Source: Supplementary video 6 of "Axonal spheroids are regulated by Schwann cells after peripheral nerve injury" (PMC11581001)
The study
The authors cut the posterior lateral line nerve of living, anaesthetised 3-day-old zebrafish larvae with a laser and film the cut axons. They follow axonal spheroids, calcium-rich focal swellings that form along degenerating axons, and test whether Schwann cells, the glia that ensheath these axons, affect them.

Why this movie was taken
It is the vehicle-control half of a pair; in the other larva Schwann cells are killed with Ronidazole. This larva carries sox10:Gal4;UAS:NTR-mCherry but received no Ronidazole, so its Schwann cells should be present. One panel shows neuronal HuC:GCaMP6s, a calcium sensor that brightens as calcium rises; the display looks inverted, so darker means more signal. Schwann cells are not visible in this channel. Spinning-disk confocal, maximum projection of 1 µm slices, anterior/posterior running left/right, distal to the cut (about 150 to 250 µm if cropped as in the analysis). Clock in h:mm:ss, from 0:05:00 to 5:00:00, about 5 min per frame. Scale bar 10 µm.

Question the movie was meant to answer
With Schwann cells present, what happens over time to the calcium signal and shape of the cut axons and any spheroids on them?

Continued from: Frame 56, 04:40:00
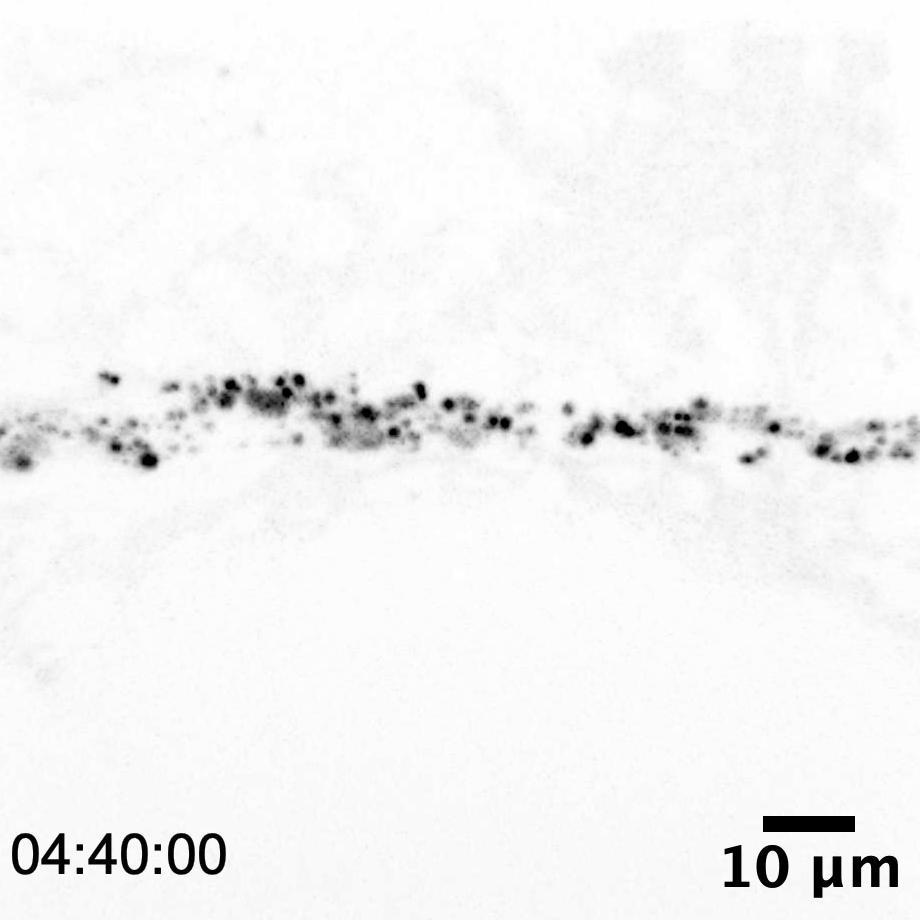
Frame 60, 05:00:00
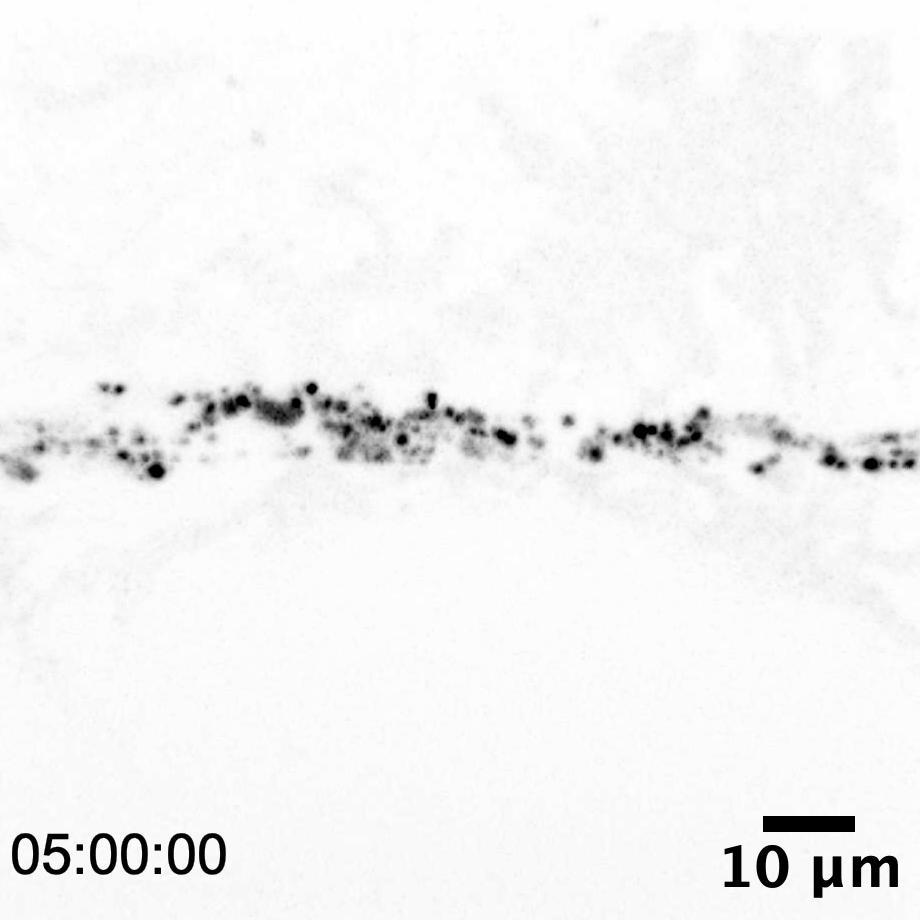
The axon debris is being cleared slowly and piece by piece, and much of it remains along the nerve path at five hours. Most fragments about 1 to 2 µm across hold their relative positions for these 20 minutes, but a few fade: one round body midway along the nerve weakens by 5:00, and another toward the tail becomes a faint patch. Local rupture or acid quenching after engulfment could explain these losses.

The diffuse patches, including a smooth one about 5 µm long in the anterior half, keep their places and rough outlines. Freely leaked sensor should spread away within seconds to minutes, so my earlier suggestion of leaked material now looks less likely. Membranes probably confine it, either in low-calcium axon remnants or inside phagocytes, with Schwann cells as candidates. Whether glia shaped the earlier swelling or breakup needs the Schwann-cell-depleted larva for comparison.

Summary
Severed lateral line axons pass from a latent phase through calcium failure and swelling to fragmentation and slow debris loss. From 0:05 to about 0:25 they stay smooth and continuous, and GCaMP6s signal near the cut halves by 0:20, suggesting that pumps still clear calcium. One or a few fibres then fill with calcium between 0:30 and 0:40 and carry the first spheroids at 0:45, which soon shrink or dim. More axons follow in waves at about 1:00 and 1:15, each high in calcium while still smooth, then beaded or broken within about five minutes. At 1:25 round and elongated spheroids crowd much of the nerve, many still joined by thin processes. Two last axons fill at about 1:50 and 2:00; the final continuous fibre has gaps by 2:15 and is in pieces by about 2:25. Fragments then break down or lose signal one by one, and by 5:00 mainly small bodies and faint patches mark the nerve path. In other severed axons, NAD+ loss through SARM1 leads to ATP failure, then calcium entry and membrane damage (PMC8612704). That sequence probably contributes here, but only calcium signal and shape are shown.

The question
With Schwann cells expected to be present, calcium signal settles from 0:05 to 0:20, rises to intense in swollen axons (0:45, 1:25), then persists in separate bodies that break down and fade (3:35, 5:00). Spheroids form on continuous axons before widespread fragmentation. Summed over the nerve, signal is lowest at about 0:20, peaks at about 2:00, halves by about 3:40, and is still over a third of its peak at 5:00, so small calcium-rich debris persists. The movie answers the descriptive question clearly for this larva, within five-minute sampling. Calcium concentration is answered only partly, because display saturation and swelling both affect signal. It does not show what Schwann cells contribute; that needs the depleted larva and replicates.

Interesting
1. Axons in one nerve fail at different times: some are swollen by 0:45, while another fills across the field only at 2:00. They may differ in calibre, NMNAT2 reserve or ensheathment. I am confident of the staggering, not the cause. Sparse labelling with axon-diameter measurements and a SARM1 mutant would test it.

2. In several axons calcium rises along the visible length before breakup. Early ones swell or bead within about 5 minutes, while the last stays smooth for at least 10 and breaks within 15 to 25. Calcium may trigger fragmentation, but the delay varies. The order is fairly certain, causality is not. Faster imaging with calpain inhibition or calcium buffering could test it, and would show whether calcium travels from the cut side, as the last axon hints.

3. Large bodies end in different ways: one 10 µm spindle shortens and breaks into small bodies by 3:50, some dim to faint patches where they lie, and one cluster loses most of its signal within 5 minutes. Many small bodies outlast them to 5:00. This could reflect division, rupture, or engulfment and acid quenching. I am moderately sure of the size difference. A calcium-independent, acid-resistant axonal marker with labelled glia and macrophages would separate these.

